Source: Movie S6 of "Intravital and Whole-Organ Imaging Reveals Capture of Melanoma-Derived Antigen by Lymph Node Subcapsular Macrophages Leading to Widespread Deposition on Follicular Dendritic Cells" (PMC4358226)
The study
The authors inject B16.F10 mouse melanoma cells that make a cytoplasmic red fluorescent tdTomato fusion protein into the footpad of mice. They use tdTomato as a stand-in for tumour-derived antigen and ask where and how such antigen is handled in the lymph nodes draining the tumour.

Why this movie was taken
To look directly at the subcapsular sinus region, just under the capsule, of the tumour-draining popliteal lymph node in a live, anaesthetised CX3CR1+/gfp mouse, 9-14 days after tumour cell injection (the matching figure says day 9). Intravital two-photon microscopy, single panel. Green: GFP in CX3CR1+ cells, which include subcapsular sinus macrophages. Red: tdTomato from the tumour cells. Blue/cyan: second harmonic signal from collagen fibres of the capsule. Yellow: green and red overlapping in the image. White arrows and arrowheads were added by the authors to point out selected red signals. Methods give z-stacks every 20 s; the printed clock (minutes:seconds) runs from 00:00 to 17:40. Scale bar 20 µm.

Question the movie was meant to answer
Where is the red tumour-derived material relative to the green cells, and what do both do over time?

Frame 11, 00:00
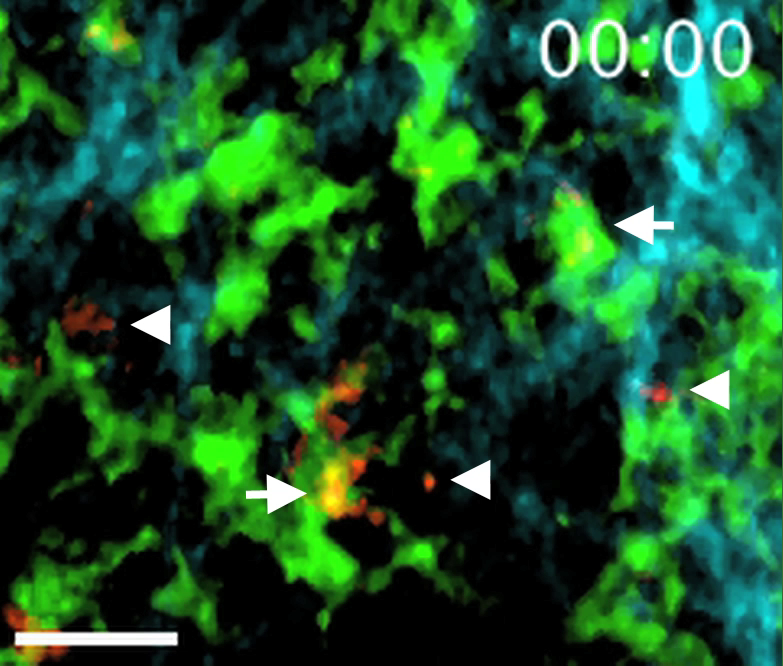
The subcapsular sinus is the lymph node's entry chamber: lymph from the footpad enters beneath the collagen capsule, seen here by its second harmonic signal, and washes over macrophages along the sinus floor. In other work, these macrophages capture particles from lymph, hold them at the surface or in compartments, and can pass antigen to B cells beneath. Since tdTomato is made in the melanoma cytoplasm, it probably arrives as debris or vesicles from dying or shedding cells, or inside migrating tumour cells. The movie asks whether macrophages take it up and whether it moves.

At the start, CX3CR1-GFP cells form a loose network beneath and between the collagen, with thick bodies and branched processes, a shape that fits resident macrophages, although monocytes and dendritic cells can also express CX3CR1. Tumour material is already there. Some overlaps GFP-positive cells, as small inclusions in one rounded body near the capsule collagen and as a larger irregular cluster on a branched cell, suggesting capture or engulfment. Other pieces, roughly 1 to 6 µm across, lie outside clear GFP signal, either free or in unlabelled cells. Most look too small to be intact melanoma cells. Overlap in one view cannot separate internalised from attached or stacked material.

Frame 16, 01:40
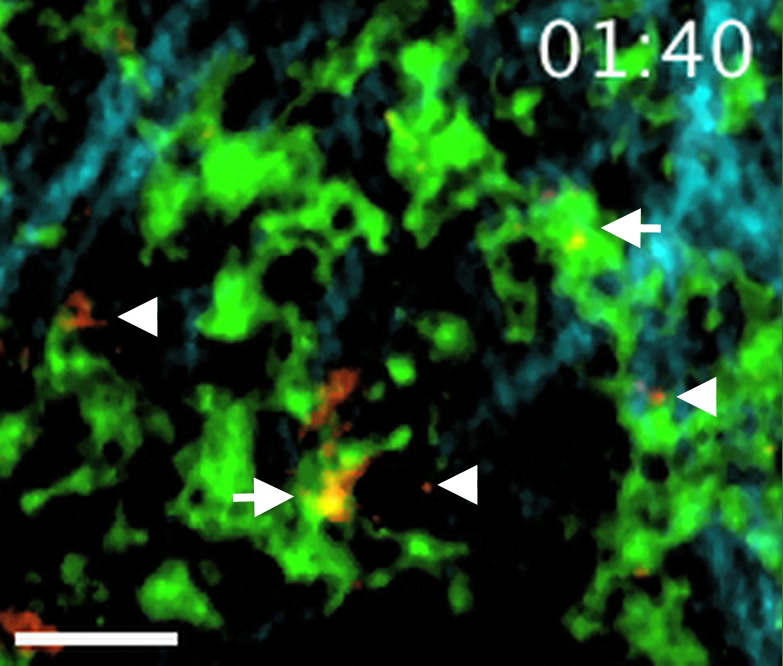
The CX3CR1-GFP cells hold their positions while remodelling their edges, probably by actin-driven extension and retraction. Fast probing is not what resident sinus macrophages are best known for: in earlier live imaging their long processes moved little, unlike those of dendritic cells (PMC3365896). The processes changing here may be parts of macrophages that face the sinus, or belong to dendritic cells or monocytes that also express CX3CR1. The branched cell on the left keeps its body in place but lengthens a thin side arm within about 40 s. Its upper process runs up beside the tumour material at 00:20, looks cut off from the body at 00:40, and from 01:00 to 01:40 touches the edge of the material again. This could be the start of capture, but the material has not moved into the cell body. Some newly visible loops and arms may reflect a small focal shift, since the collagen pattern changes too.

Tumour material stays with the two GFP-positive cells that already overlapped it, moving little relative to them, which makes chance stacking with passing debris less likely. The isolated speck also barely moves, although it dims. That argues against free drift in lymph and suggests it is tethered to matrix or held by an unlabelled cell.

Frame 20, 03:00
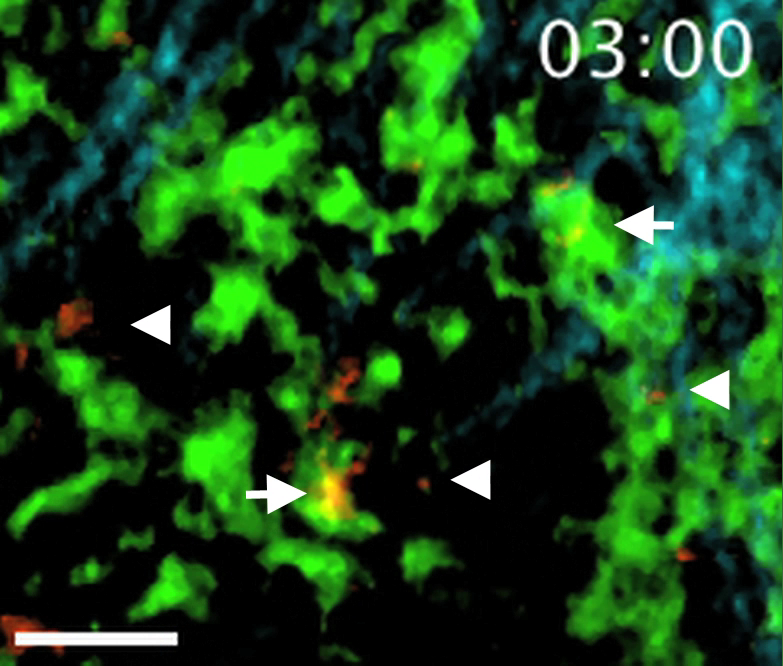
The macrophage network keeps probing, but touching tumour material does not amount to taking it up. The branched cell on the left loses most of its contact with the tumour material it was touching at 01:40. That material spreads, breaks up and then looks compact again without entering the cell body, which weakens my suggestion of early capture. Between the two large upper bodies, CX3CR1-GFP bridges thin, separate and rejoin within 20 to 40 s while the bodies stay put. This fits fast actin-based turnover of processes, although a focal shift could exaggerate it.

The overlapping material stays with its cells. The cluster changes outline as its host's thin upper arm is lost, so it is probably held in or on the cell body. The ragged material above remains largely outside GFP. The isolated speck is visible again in the same place, so its dimming was not loss. At the lower end of the right-hand network, one speck fades beneath a GFP-positive body while another, about 2 µm across, appears some 5 µm away at the network's outer edge. Both are visible at 02:40, so these are two pieces rather than one that moved.

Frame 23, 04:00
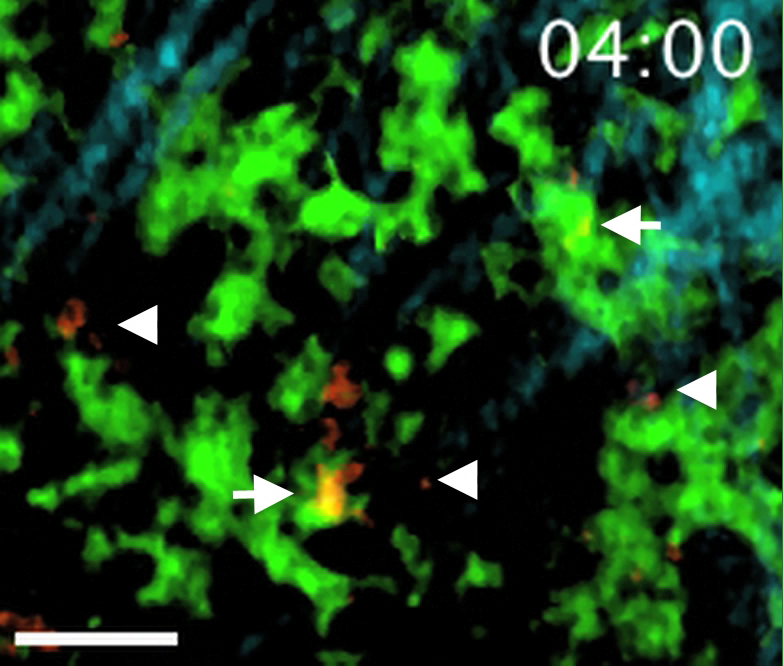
The CX3CR1-GFP cells keep rearranging their processes around tumour material that stays largely in place, so capture and holding still look separate from probing. The arm from the cell above the central tumour material drops out of view between 03:20 and 03:40, leaving a separate GFP-positive body flanking that material by 04:00. The material itself rounds into a clump about 5 µm across, then turns irregular without becoming GFP-positive. Such shape changes in place could mean soft debris being tugged, or cargo inside an unlabelled cell.

In the right-hand network, the speck overlaps GFP at 03:20, but a gap opens in the GFP above it by 04:00, leaving it at the network's edge, little displaced. If the cells truly retracted, they did not carry it with them, so it is probably held by something else; a focal shift could also open that gap.

The large cluster remains with its host, the strongest sign here of stable retention. The isolated speck also stays put.

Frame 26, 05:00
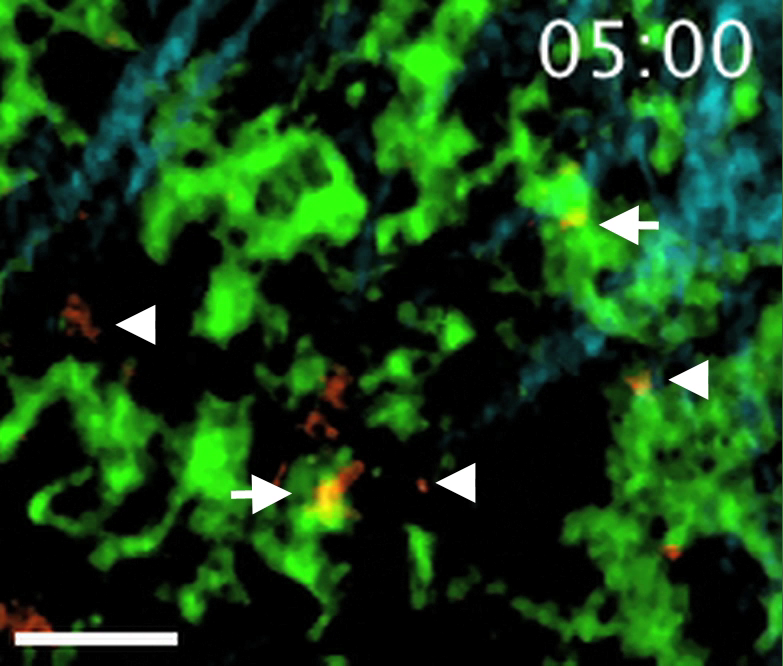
The CX3CR1-GFP cells make and lose contacts within tens of seconds, and at the right-hand network the contact with tumour material returns. At 04:20 the marked speck lies just beyond GFP, but by 04:40 a GFP-positive edge reaches up to it and the two still overlap at 05:00, with the speck displaced only 2 to 3 µm. That weakens my inference that something else holds it: a macrophage may be recapturing it, or may have kept hold through a process too thin or out of focus. At the lower right, another piece clings to the network's edge and at 04:40 stretches about 4 µm into a GFP-free space, still outside the cell.

The left branched cell does the opposite. Its upper process narrows to a thread touching the tumour material, then separates by 05:00, while GFP now extends sideways from its top. The material stays behind, so this contact again fails to end in visible uptake.

The left of the two large upper bodies joins the smaller body beside it, forming a ring around a dimmer space about 8 µm wide, possibly an unlabelled cell, though a focal shift may contribute; the right-hand upper body remains separate. The large cluster and capsule-side inclusion remain with their hosts.

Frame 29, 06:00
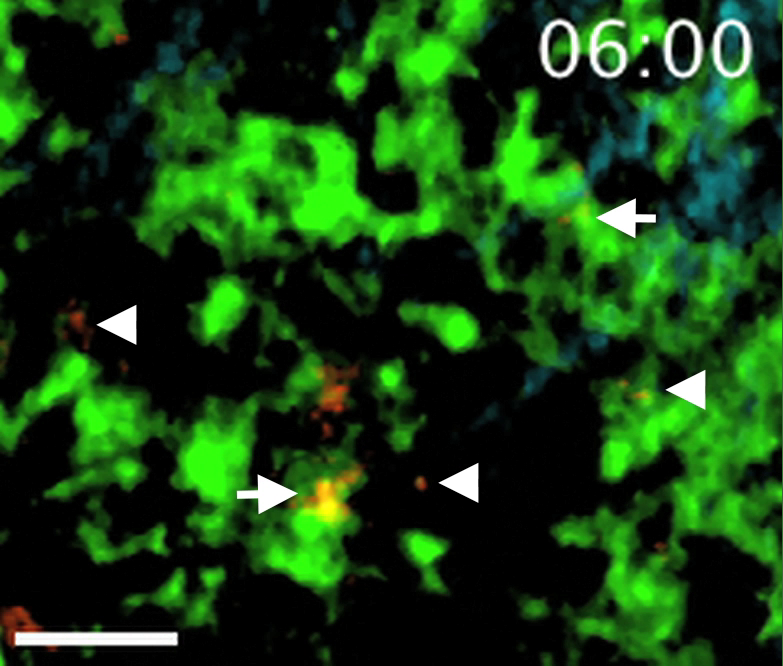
The CX3CR1-GFP network now extends around tumour material it had only touched. At the right-hand network, GFP spreads past the marked speck by 05:20. The speck stretches to about 5 µm by 05:40, then appears as two smaller pieces by 06:00, partly overlapping GFP. This favours a macrophage holding and perhaps pulling on soft debris, more than my earlier idea of another holder, but does not prove engulfment. Just below, a wide gap opens in the network, so the cells remodel strongly around retained cargo.

At the lower right, the edge piece is drawn the same way: by 05:40 it lies about 2.4 µm further inward than at 03:00, between two thin GFP-positive arms, though barely visible at 06:00.

The left branched cell's looped arm breaks into separate segments. The dim space inside the upper ring shrinks, making a stable unlabelled cell there less likely, and by 06:00 the ring is linked to the right-hand upper body. The capsule-side inclusion dims and fragments, but capsule collagen fades too, so a focal shift may explain this rather than digestion or release.

The large cluster stays with its host, and the isolated speck barely moves: most tumour material is still being retained here, not swept along in lymph.

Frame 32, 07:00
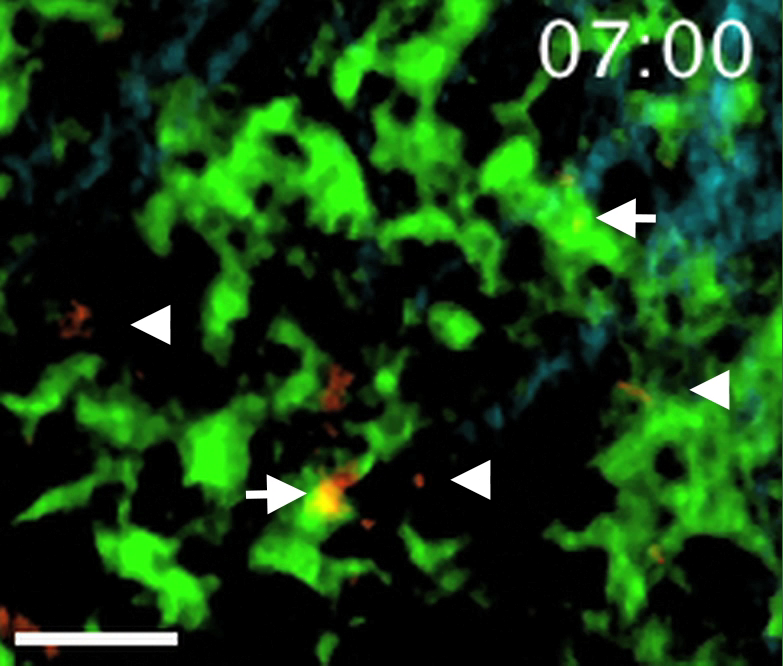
The CX3CR1-GFP network takes a piece of tumour material in from its edge. At the lower right, the piece that lay outside GFP until 06:00 overlaps it from 06:20, as thin arms on either side of it join; by 07:00 it sits about 3.4 µm inward of its position at 03:00. Overall GFP is no brighter than before, so this is probably a process wrapping and drawing in debris, although it could still be held at the surface.

The large cluster stays on its host. Its edge stretches away from the capsule by 06:20 and forms a thin tail by 06:40, and by 07:00 a separate piece about 1 µm across lies some 6 µm from the cluster's centre. A separate piece lay in almost the same place at 04:20 and 04:40, so this is probably a scrap that joins and leaves view rather than a fresh tear.

At the right-hand network, the two pieces give way to one speck, then a streak about 4 µm long at the GFP edge. That weakens engulfment and better fits material pulled at the surface.

An upper macrophage is now bridged to the small body below it, while a thick GFP-positive body appears at the lower left, arriving or coming into focus. The capsule-side inclusion stays faint, and nearby collagen has only partly recovered, so a focal shift can still explain it. The isolated speck remains put.

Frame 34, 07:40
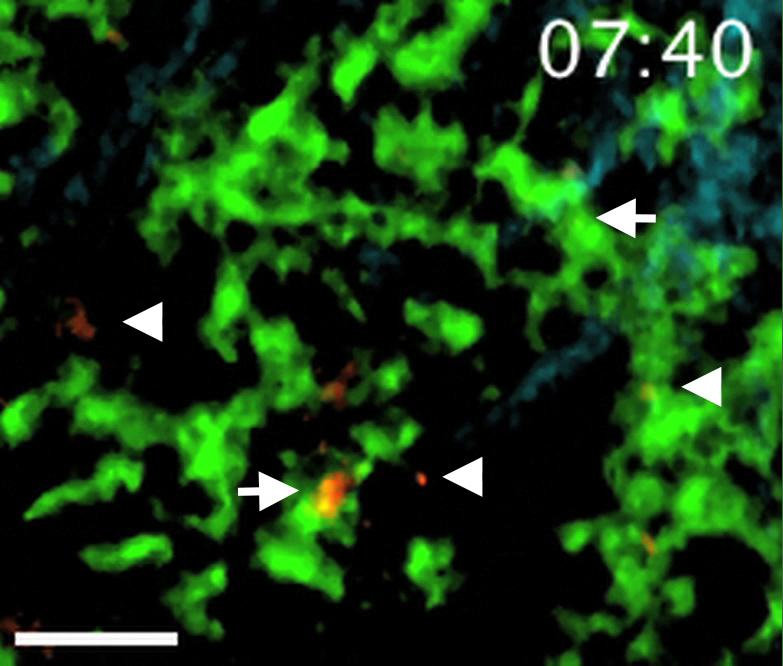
The CX3CR1-GFP cells now close around tumour material at the right-hand network. The streak that lay at the network's edge at 07:00 is overlapped by a GFP-positive column linking up toward the capsule by 07:20. By 07:40 it is a compact spot about 2 µm across within that column, displaced by less than 2 µm. My last note discounted engulfment there too readily: wrapping or uptake is possible again, although material lying on top of the cell would look similar. The lower right piece also overlaps GFP in both frames and by 07:40 lies about 4.4 µm inward of where it was at 03:00, so its capture is holding.

The large cluster stays on its host but overlaps GFP less, so some of it may sit at the surface. The small piece beside it dims in place rather than moving off, giving no sign of handover to another cell.

The upper macrophages close a gap and form a continuous, perforated strand by 07:40, while the body above separates from it. At the lower left, the thick body gives way to two pieces, through remodelling or focal shift. The capsule-side inclusion is barely detectable; the isolated speck remains put.

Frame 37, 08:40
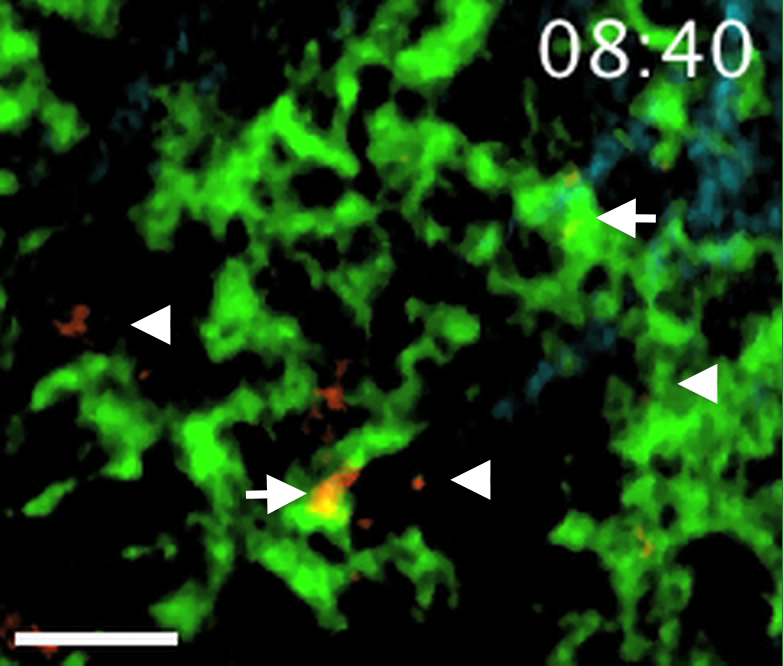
The CX3CR1-GFP cell holding the large tumour cluster is building contacts with its neighbours while keeping its cargo. The small GFP-positive body beside it, toward the capsule, merges with it into a thick arm by 08:20, and by 08:40 a thin bridge carries on toward the next cell. GFP borders nearly all of the cluster's outline at 08:00, but a hole then opens in the host's base and GFP borders about four fifths of it by 08:40, so an enclosed look can come and go. Overlap stays strongest where the cluster sits on the cell body, while its upper end tapers along the arm. The host is probably pulling soft material held partly at its surface; nothing passes to the neighbour.

At the lower right, the captured piece now lies among GFP-positive bodies, about 5 µm from where it was at 03:00, a net inward movement of roughly 0.9 µm per minute. In the right-hand network, the speck lies at the column's edge at 08:00, then almost disappears, so engulfment remains unproven there.

The capsule-side body shows overlapping signal again by 08:40, so its fading was not digestion or release. The isolated speck vanishes at 08:20 and returns in place, and the small piece beside the cluster brightens without drifting, so both appear tethered.

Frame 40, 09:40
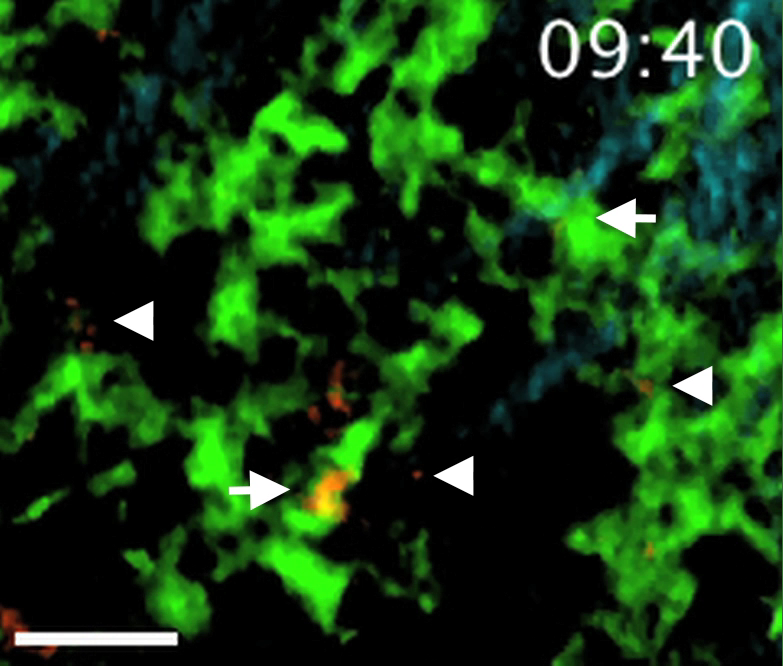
The large tumour cluster now sits between two CX3CR1-GFP bodies that may both be holding it. The host's thick arm shortens by 09:00 and is a rounded body by 09:20, linked to the base mainly through tumour material. By 09:40 it has lengthened again, still touching the cluster. I was too quick to call this the host's arm: a neighbouring cell could be sharing or pulling the cargo, although nothing is carried away.

At the left, the tumour material stays compact until 09:00, then splits into small, dim pieces by 09:40 as the branched cell's peak rises close beneath them. Tugging or focal shift could explain the break-up; uptake is still not visible.

The right-hand speck is undetectable at 09:00 but returns in place by 09:20 at the network's edge, so its disappearance was not digestion. The isolated speck and the cluster's fragment dim and recover together, pointing to focus, and neither drifts. Meanwhile, links between the upper macrophages open again.

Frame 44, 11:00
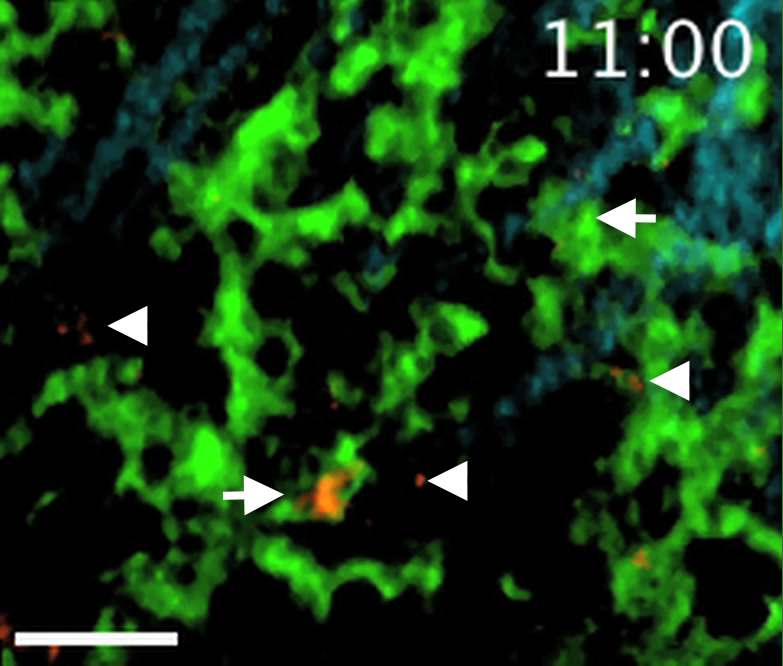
The CX3CR1-GFP cells keep the large tumour cluster in place while the cell material around it is reshaped. The cluster stretches toward the upper GFP-positive body by 10:20, but that body then shrinks without taking cargo away, which weakens the idea that it was pulling material off. By 11:00 the host's base has thinned and a narrow GFP rim follows one side of the cluster, either a thin wrapping sheet or the edge of a cell slipping from focus. Below, the neighbouring body parts from the host and spreads into an arch about 23 µm long.

The ragged material above gains some GFP overlap from 10:20, then nearly vanishes by 11:00 beside a small GFP-positive piece. A process may have reached it, but loss within 20 s is too fast for digestion, and collagen shifts suggest focus.

To the left, a process rises and joins an upper macrophage. The left-hand tumour material regroups at 10:20 and scatters again, so its earlier splitting was not lasting break-up.

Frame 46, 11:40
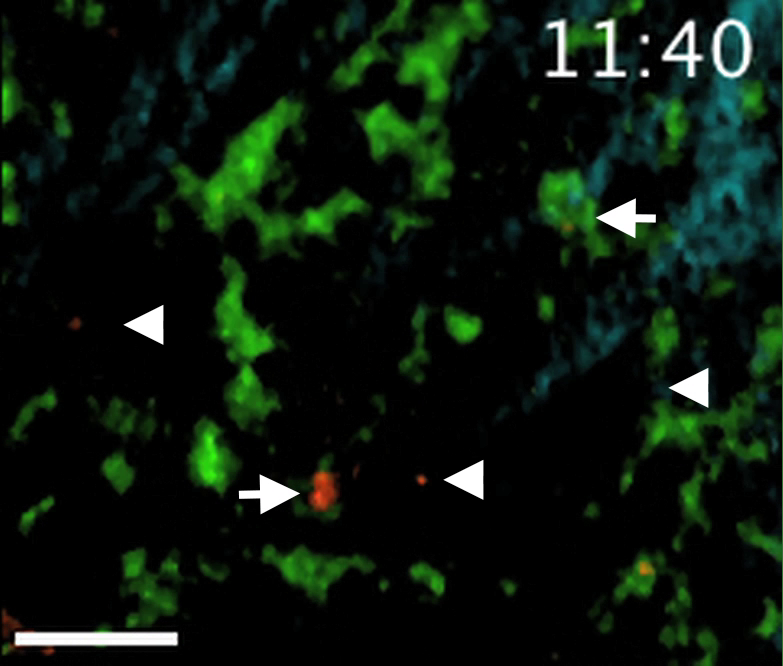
The CX3CR1-GFP network has probably not collapsed, although it looks fragmented: between 11:20 and 11:40 GFP falls in nearly every cell at once and the thin processes disappear, while the thicker bodies keep their places. Simultaneous retraction or death within 20 s is unlikely; a focal shift or signal drop fits better, as collagen and several tumour pieces dim too.

The large tumour cluster therefore looks less GFP-positive without evidence of release. It stays within about 1 µm of its earlier position, compact and roughly 5 µm long, with faint GFP around it. The isolated speck and the inclusion in the lower right-hand network also persist, so retention outlasts this dip.

The ragged material reappears at 11:20, mostly outside GFP, then largely vanishes. Its return confirms that it had not been digested and weakens my suggestion that a process had taken hold. The right-hand material forms a 4 µm streak along the network's edge at 11:20, then is lost along with the adjoining GFP, leaving its uptake unresolved.

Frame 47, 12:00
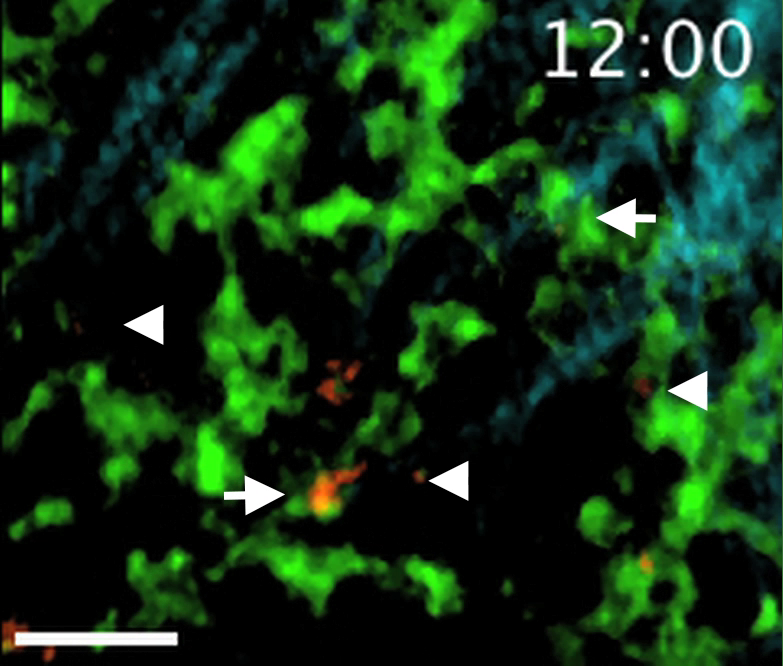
The CX3CR1-GFP network was intact throughout the apparent fragmentation: by 12:00 bodies, bridges and fine processes return together across the tissue, too many at once within 20 s to be regrowth. This supports a focal or signal dip, so single-frame gaps and links here are weak evidence of remodelling.

Retained tumour material returns with its surroundings. The large cluster again overlaps its GFP-positive host, strongest at its lower end, showing that the loss of overlap was not release. A tail about 4 µm long now reaches where a separate scrap lay at 11:40, so that scrap was probably still connected to the cluster, perhaps as soft debris stretched out of plane.

The ragged material above reappears in place, largely outside GFP. The right-hand speck returns in a GFP-poor notch of the column, which fits holding at the surface or in a fold, without proving uptake. The lower right inclusion stays on the rim of a now ring-shaped GFP structure, not in its 3 µm hole, and the isolated speck has not drifted.

